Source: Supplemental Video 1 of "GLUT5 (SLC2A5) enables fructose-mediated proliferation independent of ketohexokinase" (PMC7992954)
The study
The authors ask what determines whether human cancer cell lines can proliferate on fructose. From PC3 cells (metastatic prostate cancer) they derived a "trained" line by more than 20 passages in high-fructose, low-glucose medium, then culture in 10 mM fructose without glucose.

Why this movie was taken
It is one condition of a competition assay in which parental and trained cells share a well, to control for plating and medium. 20,000 PC3-red cells (parental, carrying a red fluorescent reporter, tdTomato according to the plasmid name) and 20,000 unlabelled trained cells were seeded together in 10 mM fructose; a companion movie uses 10 mM glucose. Single panel: phase contrast (grey) with red fluorescence overlaid. Red only marks parental cells; it does not report metabolism. IncuCyte live imaging; printed clock from day 0, 0:00 to day 4, 4:01. Scale bar 300 µm; field 1.70 x 1.27 mm.

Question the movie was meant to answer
How do the numbers and proportions of red parental and unlabelled trained cells compare over about four days in fructose medium?

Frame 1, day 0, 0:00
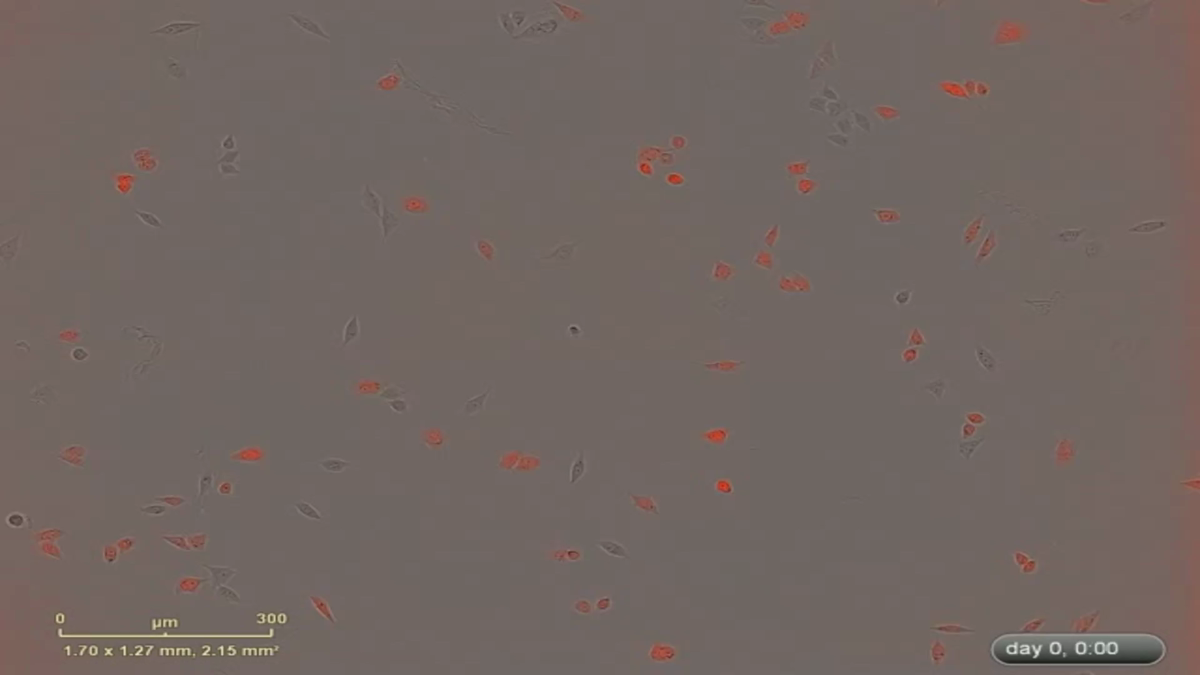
Two versions of one prostate cancer line share this dish: parental PC3 cells, marked by tdTomato, and unlabelled descendants trained by long passage in high fructose with little glucose. PC3 cells normally take in glucose, probably mainly through GLUT1, and phosphorylate it with hexokinase, feeding glycolysis, the pentose phosphate pathway and biosynthesis. From other work, GLUT1 is chiefly a glucose transporter, whereas GLUT5 takes up fructose (Km about 6 mM) and not glucose (PMC10582729). Ketohexokinase or, less efficiently, hexokinase then traps the sugar. With fructose replacing glucose, the test is which population can still fuel division; glutamine may keep non-dividing cells alive. Because the medium is common to both, a difference in growth should reflect the cells themselves, although they could also exchange metabolites such as lactate.

Parental cells start with a modest lead: about 60 tdTomato-positive and 45 to 50 unlabelled cells are intermixed across the field. Most of both kinds have attached and spread into spindle or polygonal shapes, so neither looks visibly unhealthy. Wide bare substrate separates single cells and small clusters, so crowding should not yet limit growth. The few compact, rounded cells could be dividing, poorly attached or dying; one frame cannot distinguish these, nor does tdTomato report fructose use.

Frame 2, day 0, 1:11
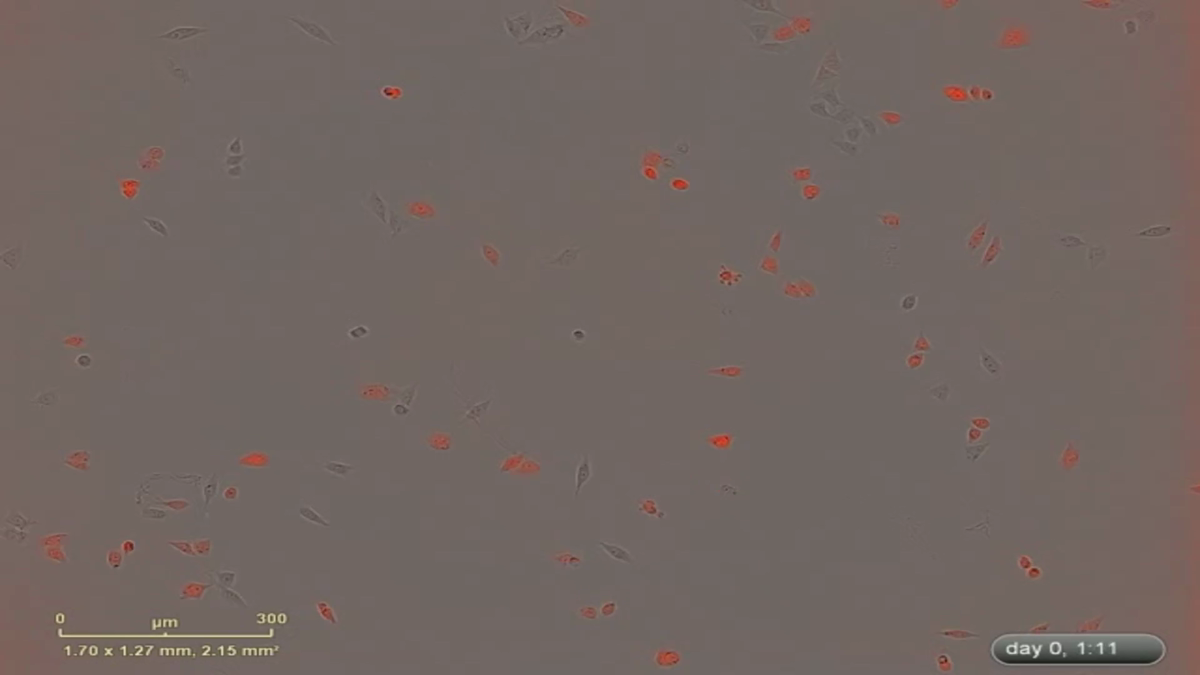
The two populations are still close in number, as expected: an hour is far shorter than a PC3 cell cycle, usually a day or more, and stored metabolites can carry cells through an early sugar change. Individual cells are already turning over. Among the unlabelled trained cells, one rounded cell has been replaced by two adjoining, flatter cells, probably daughters respreading after mitosis, and a spindle-shaped cell has contracted into a compact doublet that may be in cytokinesis. Such cells would have committed to division before this interval, so they do not yet show growth on fructose.

Parental cells are already showing damage. Two spread tdTomato-positive cells have shrunk and thrown out blebs. Actomyosin contraction pushing membrane out as apoptosis begins would look like this, although blebbing can also accompany mitosis. Another has contracted into a dense labelled doublet whose fate is open. Two rounded parental cells have gone further and lost their label, one leaving a shrivelled remnant and the other a pale rounded form, as if their membranes had ruptured and tdTomato had escaped. Plating stress could explain these losses as well as fuel shortage, and they are too few to separate the populations.

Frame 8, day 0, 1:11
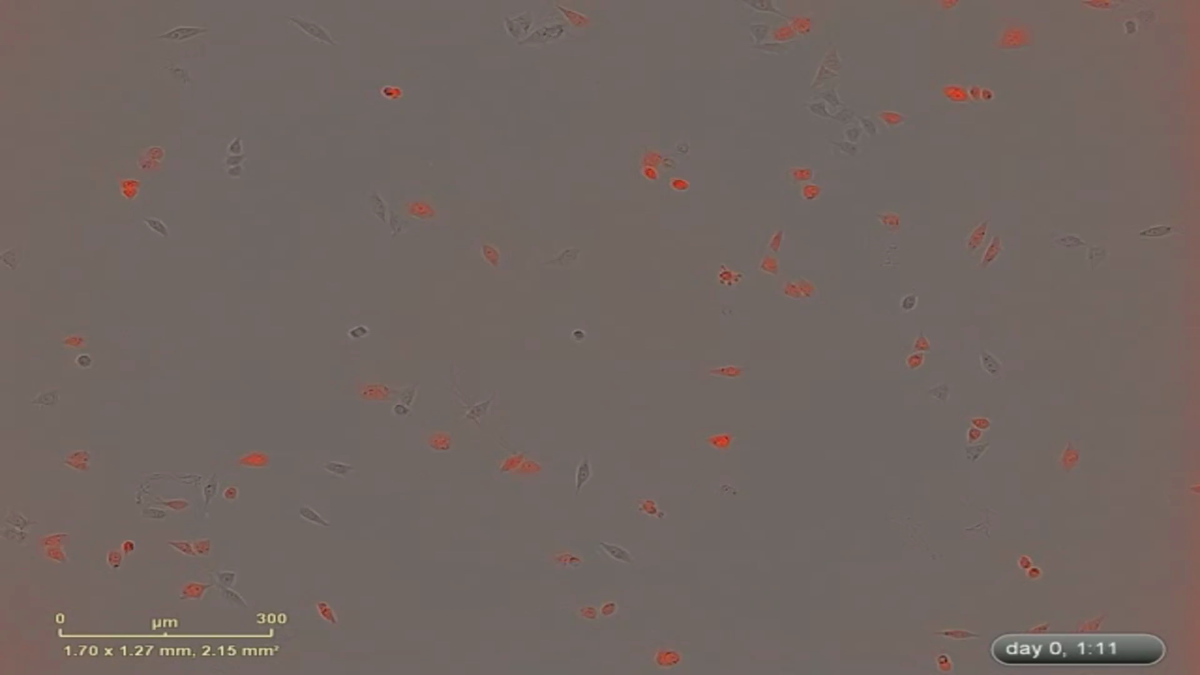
Neither population has had time to do anything here: the clock still reads 1:11, and every parental and trained cell keeps its place and shape, so this is the same time point held on screen rather than an hour of quiet. The stillness therefore says nothing about arrest or fuel shortage.

The open cases stay open. The blebbing tdTomato-positive parental cells have neither fragmented nor respread, and the compact unlabelled doublet has not flattened into two daughters, so apoptosis and division remain probable readings that only later time points can test.

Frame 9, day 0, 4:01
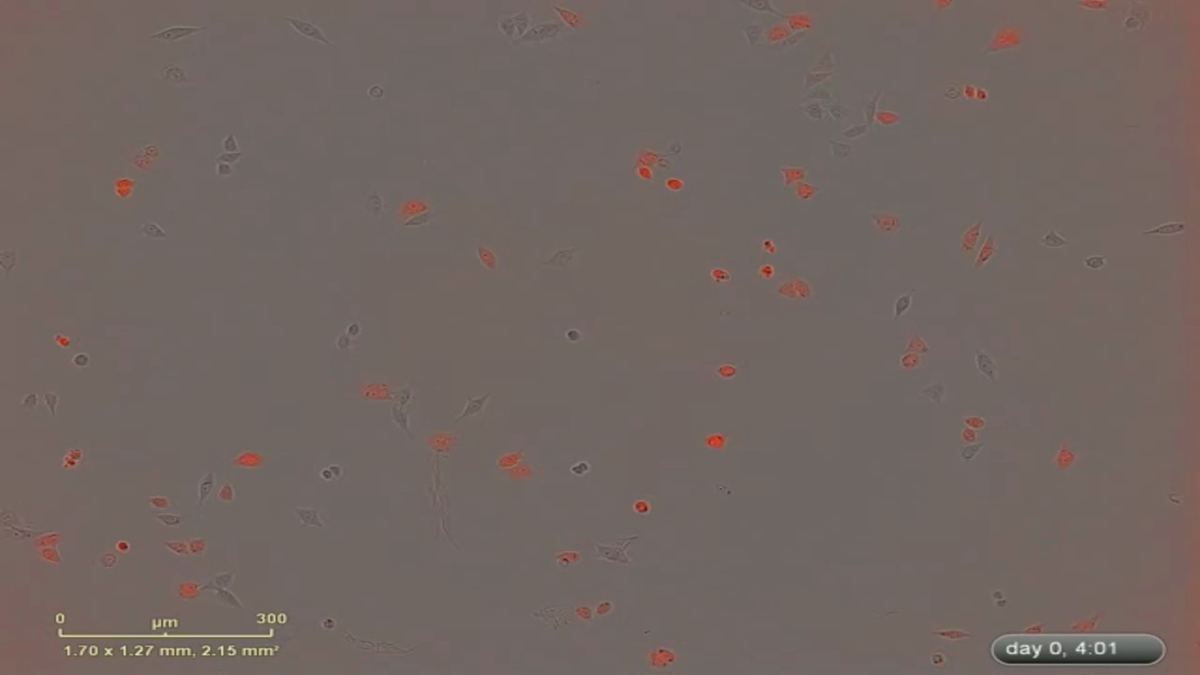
The populations are starting to part: parental cells are dying, while trained cells are still dividing. Several spread tdTomato-positive cells have contracted, including a neighbouring pair now reduced to dense, blebbed bodies. The earlier blebbing parental cells have become compact rather than respreading, which favours apoptosis over mitosis. The dense labelled doublet has become one pale, unlabelled ring, so it was dying rather than dividing. A bright parental cell beside a rounded pair has likewise been replaced by a pale, rounded, unlabelled form, probably the same cell after its membrane ruptured and tdTomato leaked out. Such ghosts could be miscounted as trained cells.

Among trained cells, the compact doublet has resolved into two adjoining cells, supporting cytokinesis. A flat cell near the field's edge seems to have given two, and two spindle-shaped cells have become compact doublets, probably dividing.

Parental cells unable to use fructose may be running short of ATP and redox capacity. Plating damage or the reporter alone is less likely, because in the companion glucose well parental cells stay attached and keep their number over these hours. Most parental cells here also remain attached, and these trained divisions probably began on earlier reserves.

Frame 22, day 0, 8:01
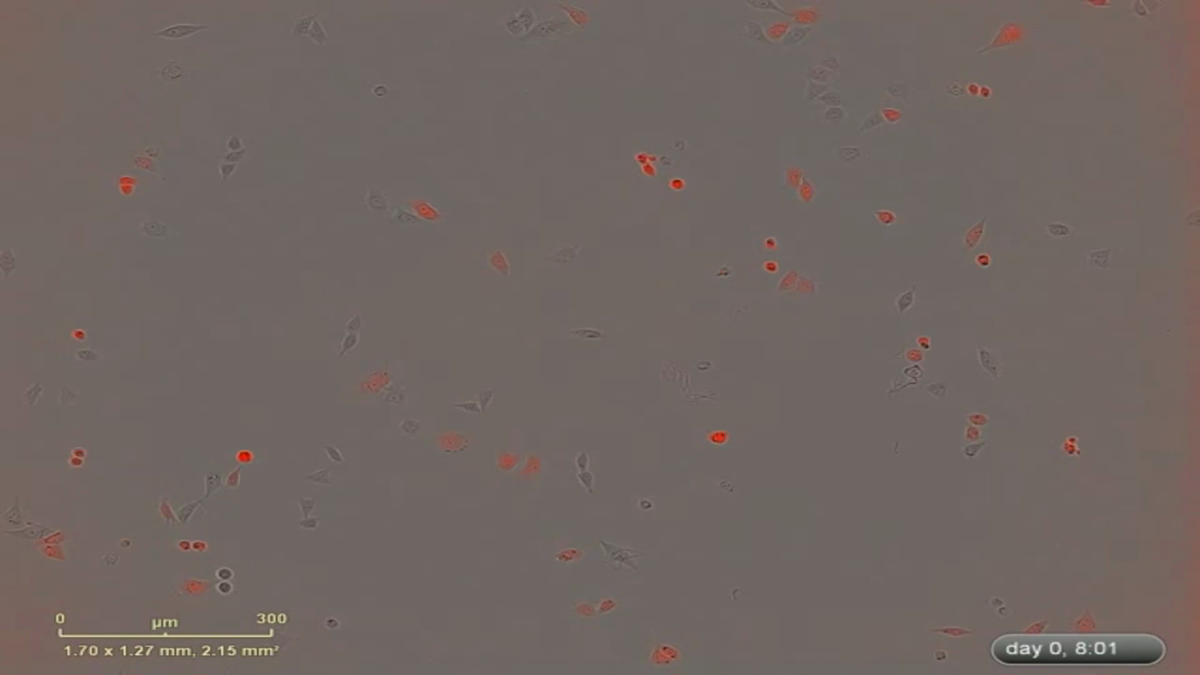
Parental cells are now failing through to lysis while trained cells finish divisions and respread, so the split is widening. At least four bright, compact tdTomato-positive cells have become unlabelled remnants, some shrivelled and some pale and rounded, one of them amid scattered debris. Membrane rupture releasing the soluble reporter best explains this and strengthens the earlier ghost reading. Other parental cells that were spread have contracted, and one has broken into blebbed lobes, as in apoptosis. A single smooth, bright rounded one could instead be entering mitosis.

The two compact trained doublets have opened into spread pairs, confirming division. Three other flat trained cells also appear to have become pairs, and two rounded ones have flattened, so their rounding was not death. Two flat trained cells beside a parental cell have rounded together, probably entering mitosis.

Trained cells probably keep enough ATP and biosynthetic carbon from fructose, but eight hours is still within reach of reserves. Many parental cells remain flat, so their loss is unsynchronised, perhaps reflecting uneven stores.

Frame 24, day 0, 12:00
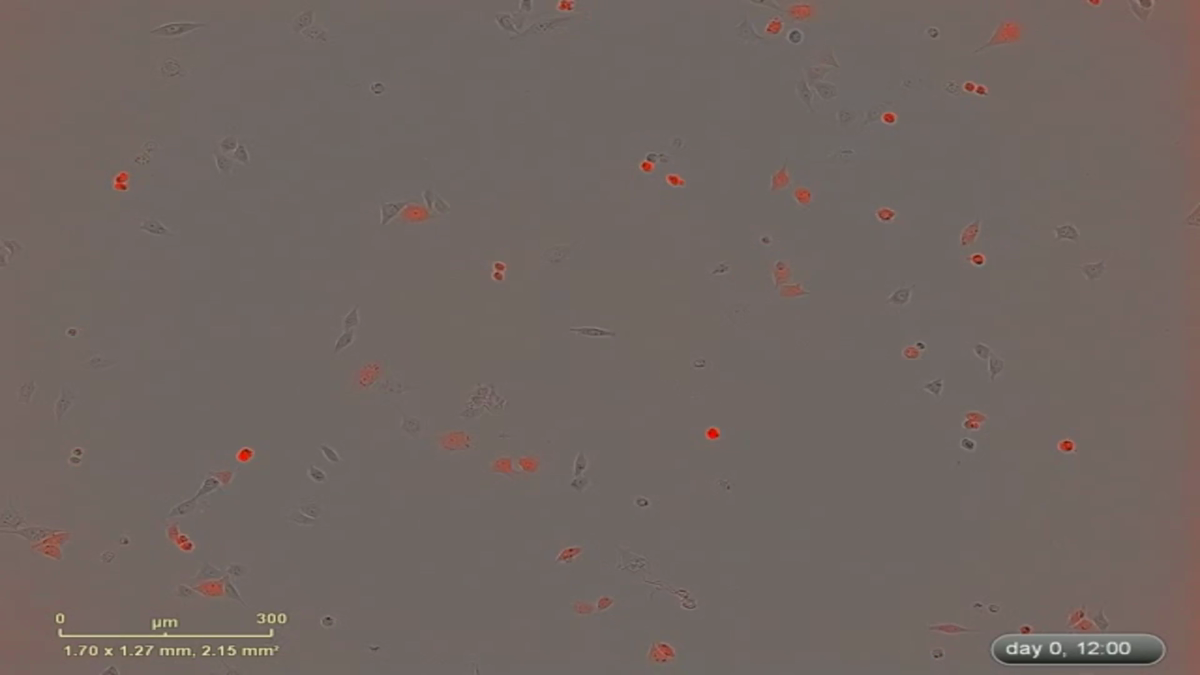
Parental cells keep dying, while trained cells recover from division and spread, so the balance is shifting mainly through parental loss: about a third of the starting tdTomato-positive cells are gone. A compact tdTomato-positive cell and a rounded pair have left pale remnants in place, as though their membranes had failed and released the reporter. The pair had stayed compact rather than respreading, so a rounded parental doublet need not mean successful division. Elsewhere, one spread parental cell has contracted into a bright sphere, and another has become a rounded doublet that could be cytokinesis or apoptotic splitting.

Among trained cells, the two spheres beside a flat parental cell have been replaced by about four flat cells around it, so both had been in mitosis together and both divided. Other trained cells are newly rounded, perhaps entering it.

Trained cells probably still fund adhesion and division, whereas some parental cells may no longer sustain ATP or redox balance. Yet several parental cells remain well spread, perhaps living on glutamine or reserves, so half a day cannot establish fructose-supported growth.

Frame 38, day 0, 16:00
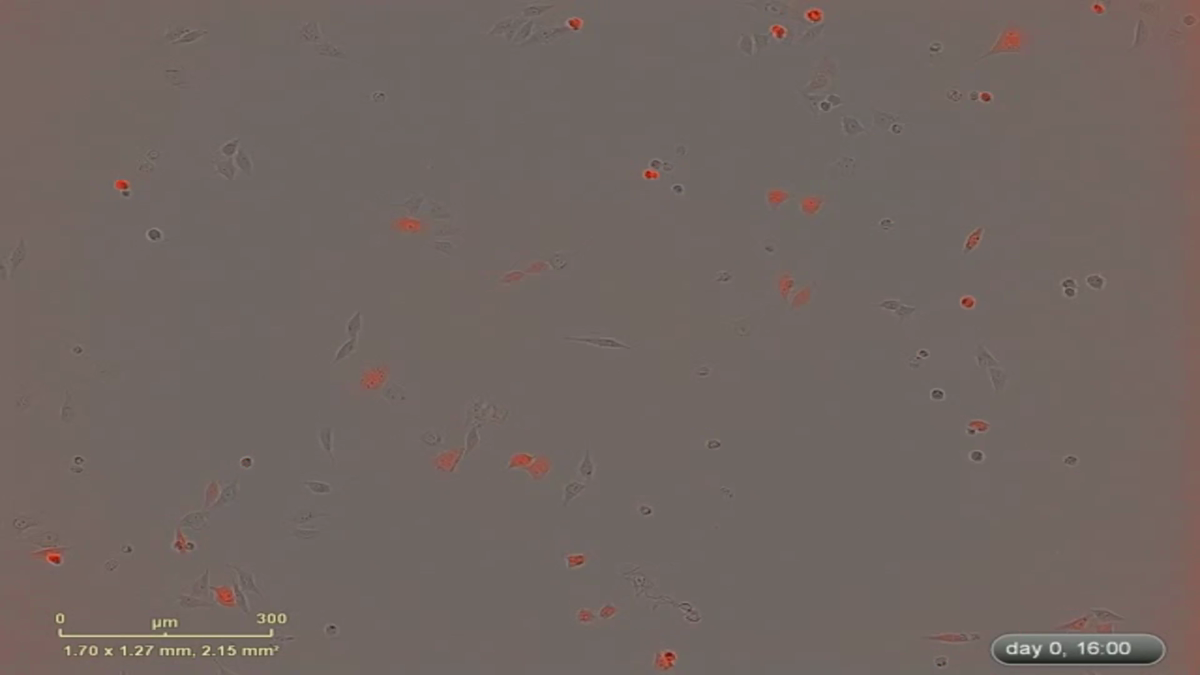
Parental cells are now lysing in a wave, though at least one has divided. Seven or so compact tdTomato-positive cells, including the newly contracted bright sphere, have become dark, unlabelled bodies in place, and one member of each of two rounded doublets has lost its reporter. Loss of membrane integrity after apoptosis would explain this, so lysis seems to follow contraction within hours. These ghosts increasingly resemble rounded trained cells.

However, one parental doublet has opened into two elongated, attached tdTomato-positive cells. It was therefore probably in cytokinesis, not splitting apart by apoptosis. Some parental cells evidently retain enough ATP for division and respreading, perhaps from reserves or glutamine.

Trained cells keep cycling: a single flat cell appears to have become an adjoining pair, and others have rounded, one into a compact doublet, probably in mitosis. Parental death still outweighs trained gains in shifting the proportions. An energy or redox deficit is likely, because labelled cells in the companion glucose well are increasing, not lysing, at this age.

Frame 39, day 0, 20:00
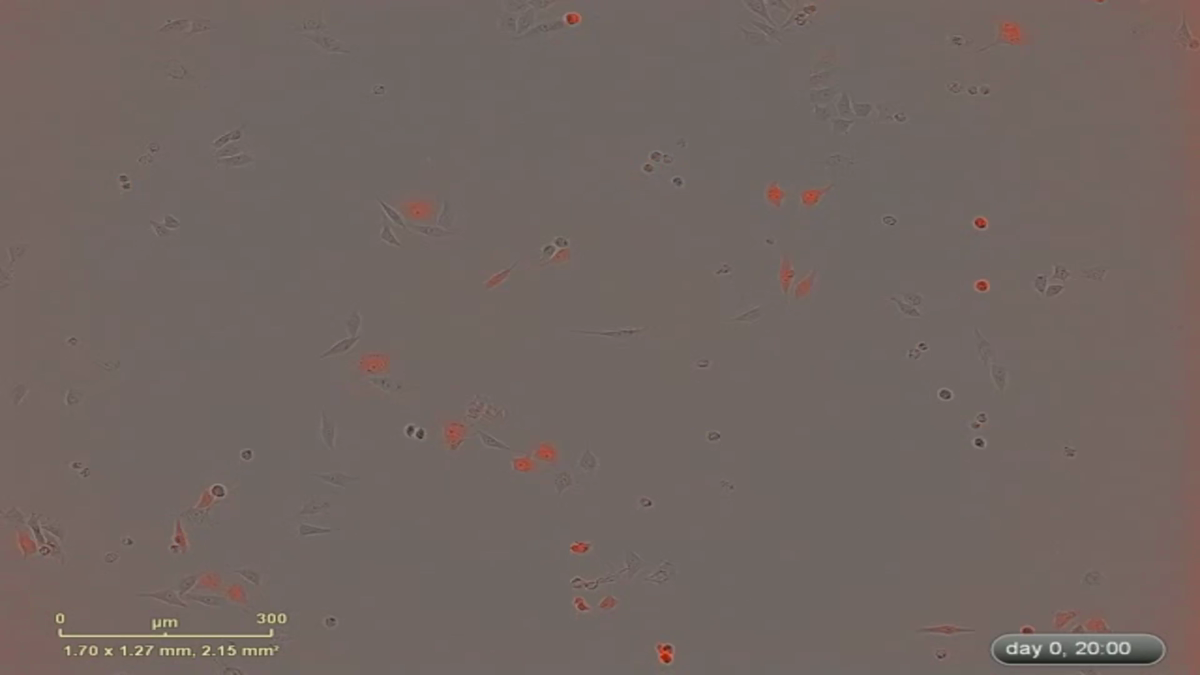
Trained cells are now adding numbers as well as surviving, while compact parental cells continue to lyse. Among trained cells, a rounded one has become two attached cells, a rounded group has flattened into several spread cells, and two formerly flat cells are now tight doublets, both beside parental cells, probably in cytokinesis. Cells dividing at 20 hours have probably spent much of S and G2 in this medium, so fructose-supported biosynthesis is more plausible than before, although reserves and glutamine could still contribute. Not every rounded trained cell is dividing: two have stayed single spheres since 16:00 or earlier, long for mitosis, and may be stalled or dying.

About six compact tdTomato-positive cells have become unlabelled bodies, consistent with membrane rupture, and a parental spindle has contracted into a bright sphere. Roughly half of the starting parental cells are now lost. Yet those already well spread mostly persist, and one bright cell appears to have become two dimmer, attached ones, probably by division. Parental failure is therefore uneven: perhaps the survivors have larger stores or some fructose use.

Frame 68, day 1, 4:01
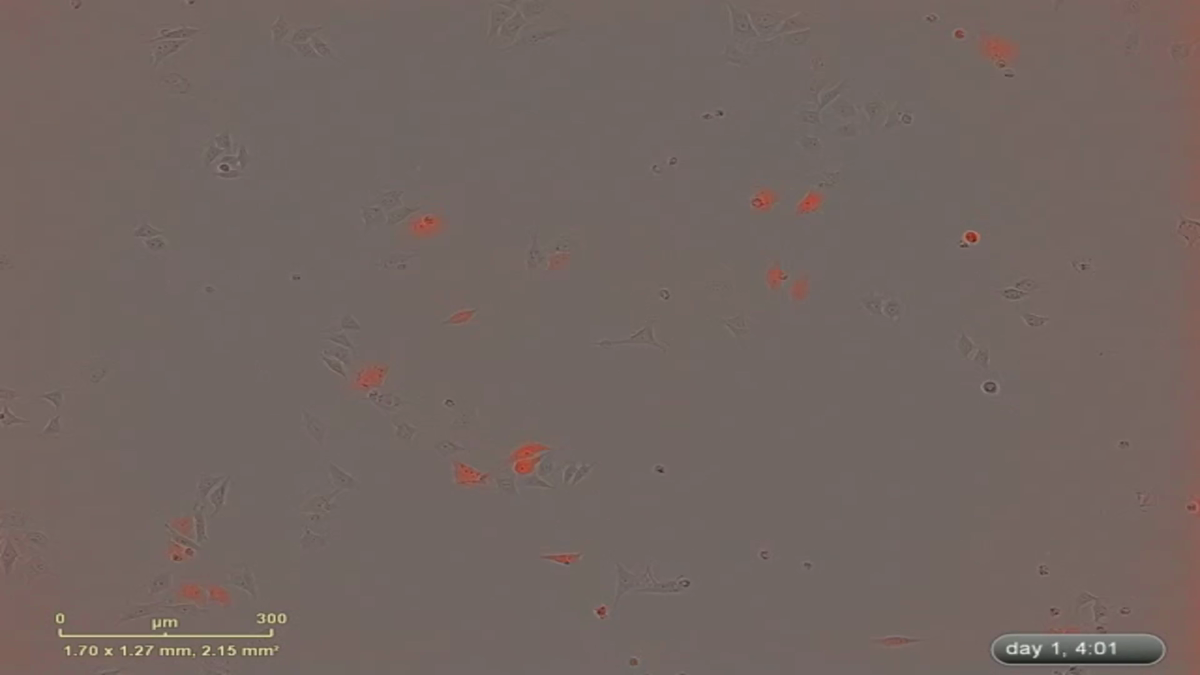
Parental loss is slowing to a stop while the trained cells keep dividing, so trained growth now drives more of the shift. After falling to about 22 by day 1, 1:11, tdTomato-positive cells hold that number at 4:01. The tight trained doublet beside a parental cell has opened into spread daughters, confirming cytokinesis. Next to the central tdTomato-positive pair, a trained cell rounded by day 1, 0:00 became two narrow, attached cells by 4:01. Such repeated, completed divisions strengthen the case that fructose carbon supports biosynthesis, though glutamine could still contribute.

Several compact parental cells have lost their signal or disappeared, including most of a dense doublet, but most flat ones persist without clear division. They may be sustaining ATP on glutamine or limited fructose use while lacking the carbon to progress through the cycle; slow cycling would look the same. One contracted parental cell respread into a spindle, so contraction is not always terminal, as I had implied.

Many unlabelled ghosts have also gone, probably by detachment, making them less likely to be miscounted as trained cells. The two trained cells that had stayed rounded went too, leaving no daughters, so a few trained cells probably also die.

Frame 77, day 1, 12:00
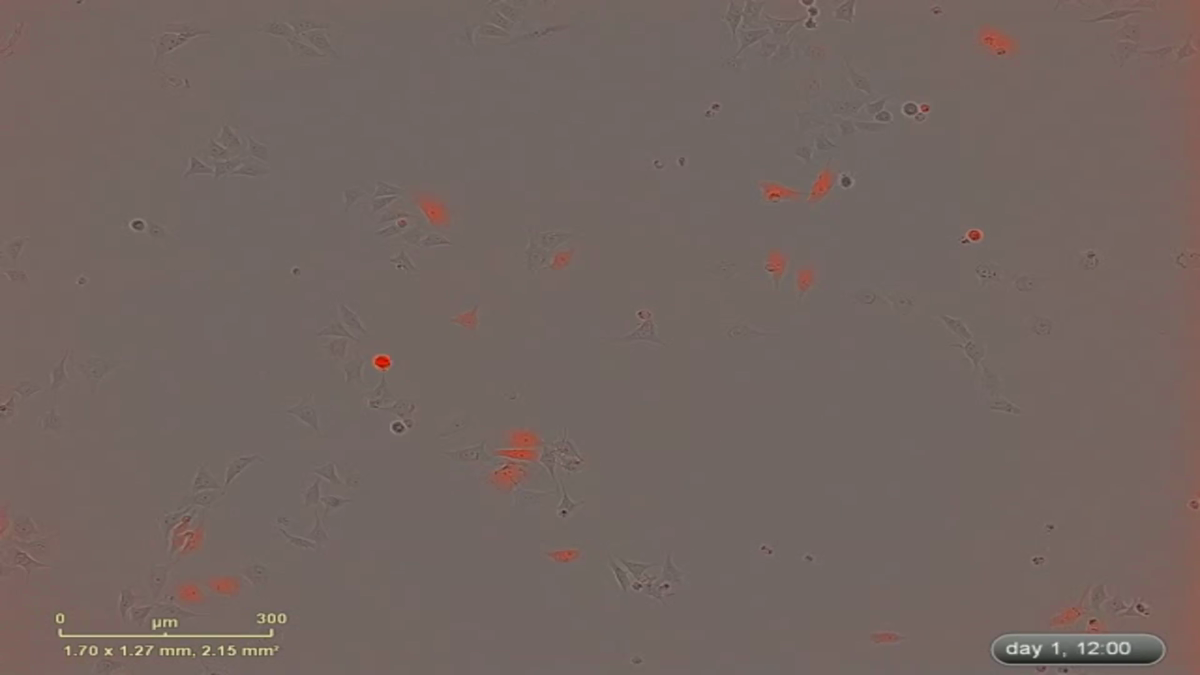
Trained cells now drive the shift, because they are multiplying while parental numbers hold nearly flat. A compact trained cluster containing a rounded cell has opened into about six spread cells. Two trained cells that had rounded by day 1, 8:01 are no longer spheres at 12:00, and more attached cells lie around them, probably including their daughters. Others have newly rounded, likely for mitosis. Sustained division at 36 hours makes reserves alone an unlikely carbon source, so continuing fructose use is the better explanation, with glutamine perhaps contributing.

Most tdTomato-positive cells remain flat and still crawl: one has joined the central pair, making a trio by migration rather than division. They evidently afford adhesion and motility, yet established pairs have not become larger families, consistent with arrest or slow cycling.

One large parental cell, spread at 8:01, is now a smooth, bright sphere. This could be mitotic entry or contraction before death; whether it gives two attached daughters or a ghost will decide.

